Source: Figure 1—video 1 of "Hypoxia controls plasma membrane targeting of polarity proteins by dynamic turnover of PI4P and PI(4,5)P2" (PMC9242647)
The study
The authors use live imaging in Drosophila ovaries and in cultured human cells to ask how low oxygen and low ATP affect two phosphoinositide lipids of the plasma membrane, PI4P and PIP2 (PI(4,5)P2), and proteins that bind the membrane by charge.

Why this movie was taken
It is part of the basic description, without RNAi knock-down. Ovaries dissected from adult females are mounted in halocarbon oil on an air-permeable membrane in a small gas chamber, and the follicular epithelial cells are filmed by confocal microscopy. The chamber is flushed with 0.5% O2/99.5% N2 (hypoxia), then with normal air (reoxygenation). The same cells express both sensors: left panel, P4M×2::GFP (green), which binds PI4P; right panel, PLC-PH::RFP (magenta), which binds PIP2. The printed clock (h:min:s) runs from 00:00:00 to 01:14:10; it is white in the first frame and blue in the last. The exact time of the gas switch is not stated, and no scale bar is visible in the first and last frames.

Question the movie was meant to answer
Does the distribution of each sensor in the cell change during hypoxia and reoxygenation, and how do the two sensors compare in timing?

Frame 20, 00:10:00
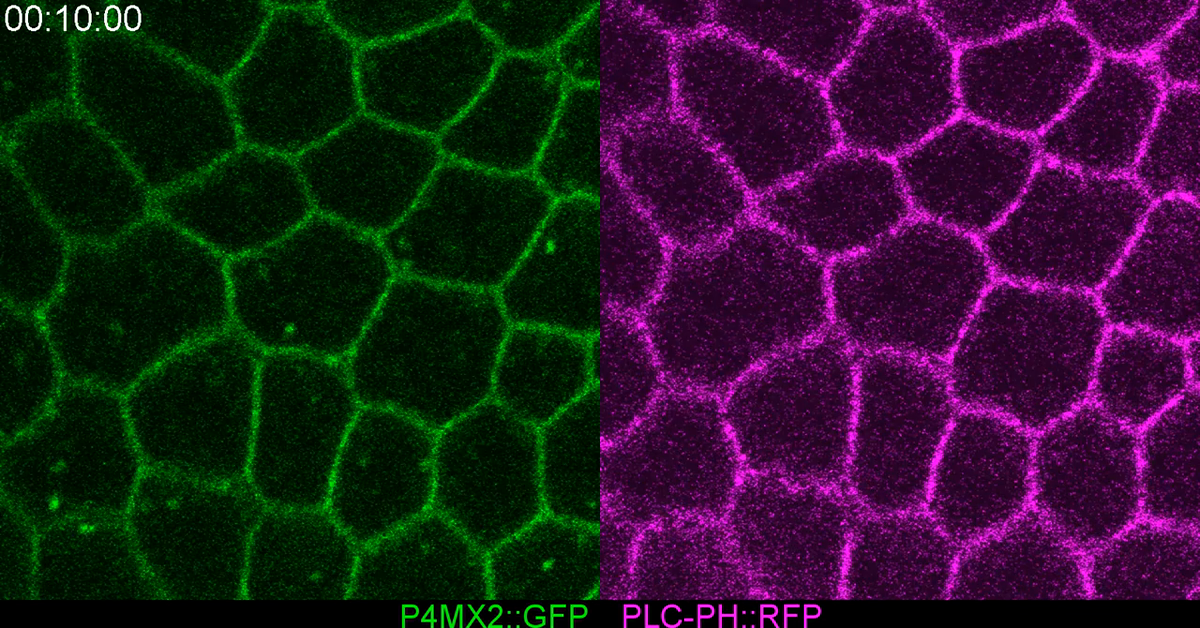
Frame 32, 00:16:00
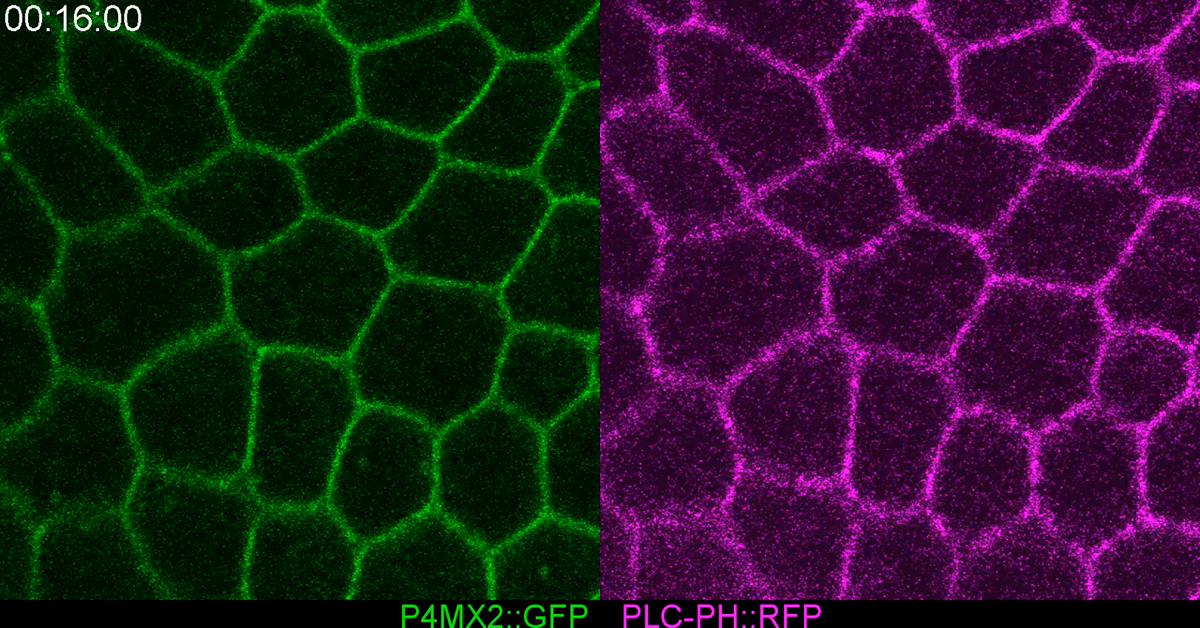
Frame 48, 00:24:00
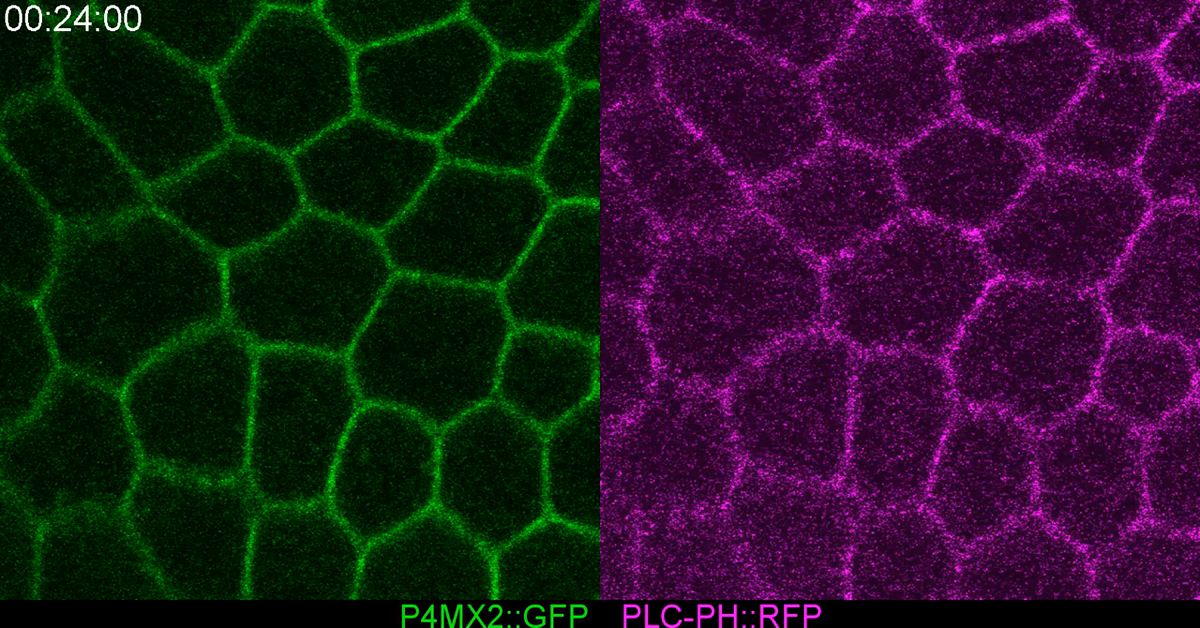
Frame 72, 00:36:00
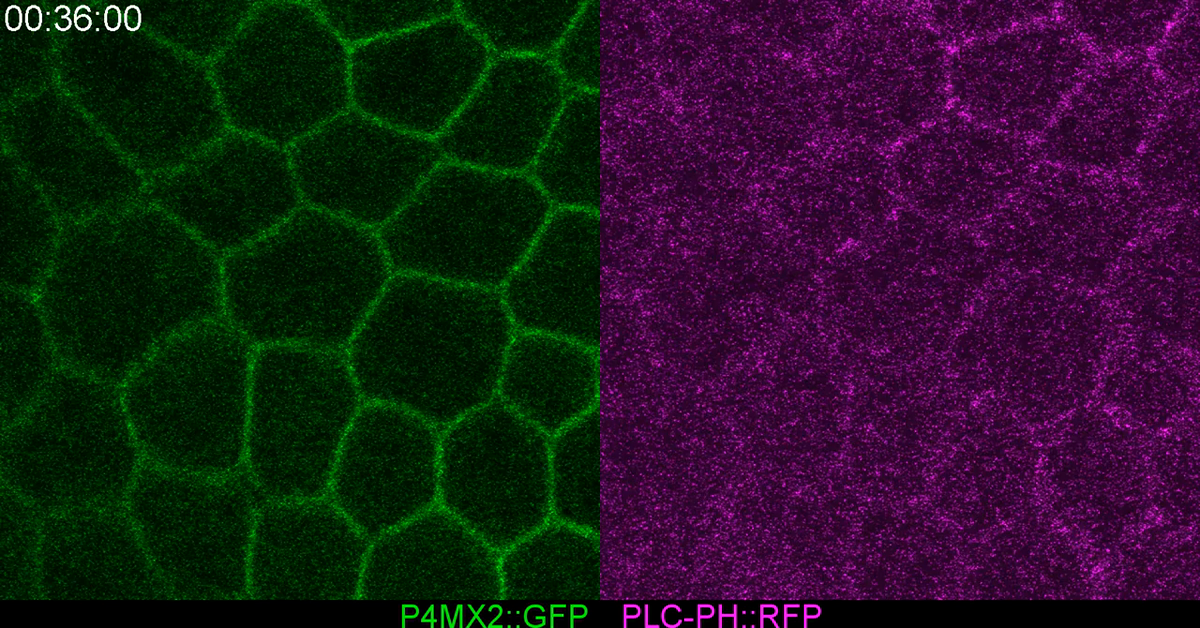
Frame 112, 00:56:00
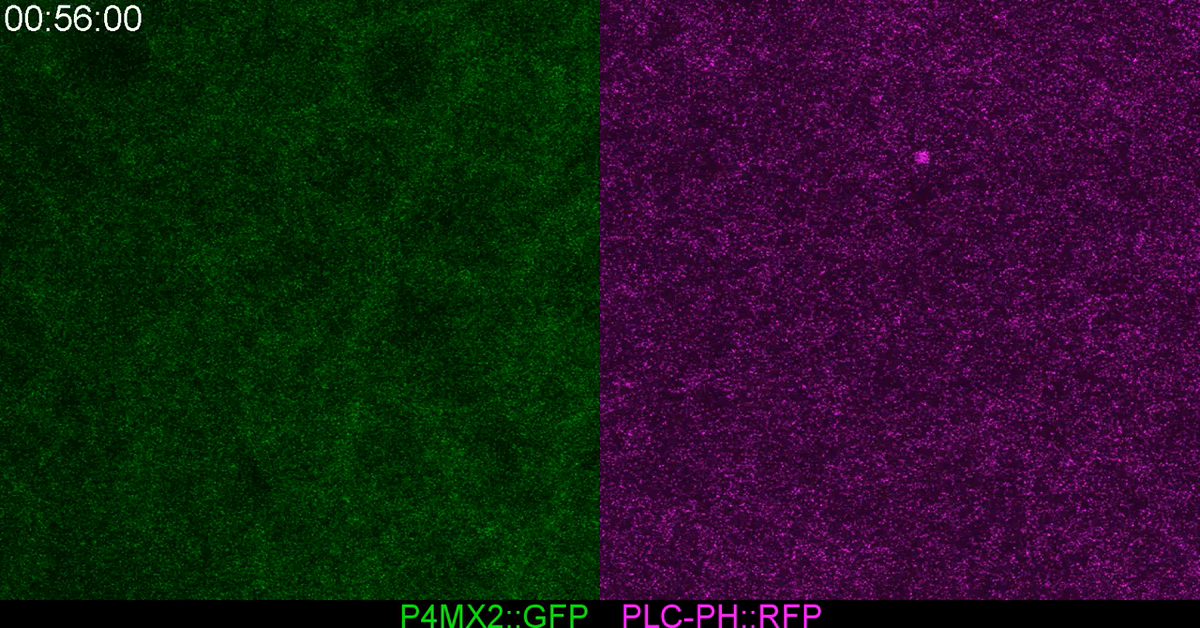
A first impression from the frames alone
Plasma-membrane PIP2 is lost while its precursor PI4P is still near full strength; PI4P is the last pool lost and the first regained. Seen: PLC-PH::RFP borders are about half gone by 00:24:00 and nearly gone by 00:40:00, while P4M×2::GFP still outlines every cell. P4M×2::GFP borders fade only by about 00:52:00 and are the first to return, near 00:59:40. Established: PIP5-kinases make PIP2 from PI4P using ATP. Inference: substrate shortage does not start the PIP2 loss. The PIP5-kinase step probably fails at a higher ATP level than PI4KIIIα, or PIP2 is actively dephosphorylated and so feeds PI4P. The cell would then give up PIP2 signalling first while keeping the PI4P charge pool.

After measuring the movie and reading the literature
PIP2 sensor leaves the membrane before PI4P sensor
In one filmed fly egg chamber short of oxygen, the sensor for the membrane lipid PIP2 left all 56 measured cell borders before the sensor for its precursor PI4P (about 15 minutes earlier) and came back later in all 22 measured cells (about 1.5 minutes), an order the source paper already reports.

The observation is real at the level of the sensors, and the paper already reports it. In one egg chamber, the PIP2 sensor fell to half before the PI4P sensor at 56 of 56 tracked borders, at 26 and 41 min, with a median lag of 15 min. At 24 min the two stood at 53% and 97%. One correction: the PI4P sensor has lost nearly half by about 40 min and is almost gone by 52 min. After air returned, cytosol cleared of the PI4P sensor first in 22 of 22 cells, by a median of 1.5 min. My first version of that measure gave only 14 of 22, because it misread the start of the magenta trace; the raw frames support the corrected one. Bleaching and saturation do not explain the order.

It repeats in the only other opened movie with both sensors, a single HEK293 cell. Two fly movies with one lipid sensor each agree indirectly.

The cause is untested. No lipid mass, no ATP in the same cells, no PIP5-kinase or phosphatase knock-down is available here. What the movie does suggest is that PIP2 loss does not start from lack of PI4P. The paper's reading, conversion of PIP2 to PI4P with both kinases starved, is enough for the order of loss: a model with one shared ATP response gives half-losses of 26.8 and 40.2 min. It is not a perfect account. It brings PI4P back about 3 min late, and a model in which the PIP5-kinase step fails 8-10 min earlier fits better with one more free parameter. Simpler versions failed on recovery or gave the wrong order in 15 of 80 settings. No PI4P surge accompanies PIP2 loss, and the two half-times hardly correlate from border to border. So the first reader's threshold idea stays open, at about 20%.

A further caveat is the probe. In ATP-depleted yeast the PLCdelta PH sensor lost all surface contrast while 30% of PIP2 remained. The order of the sensors is shown; the order of the lipids is probable.

The paper states the order both ways, plots it in Figure 1A' and repeats it in Figure 7C. Figure 7-supplement 2, opened last, shows both sensors but too few time points to time them. Figure 5-supplement 1 shows that another border protein, Rbo, stays while the PIP2 sensor leaves. What remains as new is only a hypothesis.

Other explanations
(1) Sensor behaviour in ATP-poor cells creates or exaggerates the order, about 25%. FOR: in ATP-depleted yeast GFP-PH-PLCdelta1 lost all surface contrast with 30% of PIP2 left by mass spectrometry, and in stationary phase with 56.6% left (PMC11535894); P4M×2 is a tandem probe and gains free probe from the puncta. AGAINST: order also holds on return in 22/22 cells; Lgl, called more PIP2-dependent by the paper, also leaves early. Neither excludes it. 
(2) PIP5K step fails at a higher ATP level than PI4KIIIalpha (first reader), about 20%. FOR: the split model fits better. AGAINST: one extra free parameter; the loss order is reproduced without it; no ATP titration; the paper quotes a high Km ATP (500-700 uM) for PI4KIIIalpha. 
(3) PLC hydrolysis of PIP2, about 5%: untested; would not feed PI4P. 
(4) Bleaching, focus, saturation, GFP-versus-RFP effect: not the main cause (reversible signal; same plane; GFP versions agree indirectly). PLC-PH::RFP also leaves while Rbo::GFP stays at the border in Fig 5-supp 1B, n=22, so loss is not a general loss of border signal.

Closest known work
PMC9242647 (source, opened): same order in loss and return, same conversion reading; does not propose a PIP5K ATP threshold in the parts read. PMC11535894 (opened): yeast, ATP depletion removes PLCdelta-PH border signal while 30% of PIP2 remains; no PI4P timing in the passages read. Not opened, seen only as search abstract: PMC9470164 (PIP5K positive feedback by PIP2). Dong et al. 2015, cited by the source for hypoxic PIP2 loss, was not found by search. What is left as new: nothing in the observation; only an untested PIP5K-threshold hypothesis.

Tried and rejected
First reoxygenation segmentation broke on puncta; the second left 8 borders (green first in 8 of 8). A first cytosol-clearing measure gave green first in only 14 of 22 cells, with negative lags: these came from magenta starting below threshold at the first time point; starting the search after the peak gave 22 of 22. Both numbers are reported because the rule was changed after seeing the result; a check and the paper's asterisks agree with the second. Abrupt zero-ATP model rejected: no match to times. First model fit crashed, redone in a check. Green half-loss varies across the image (rho 0.82 with x), magenta hardly (0.25): unexplained, possibly tilt or local oxygen.

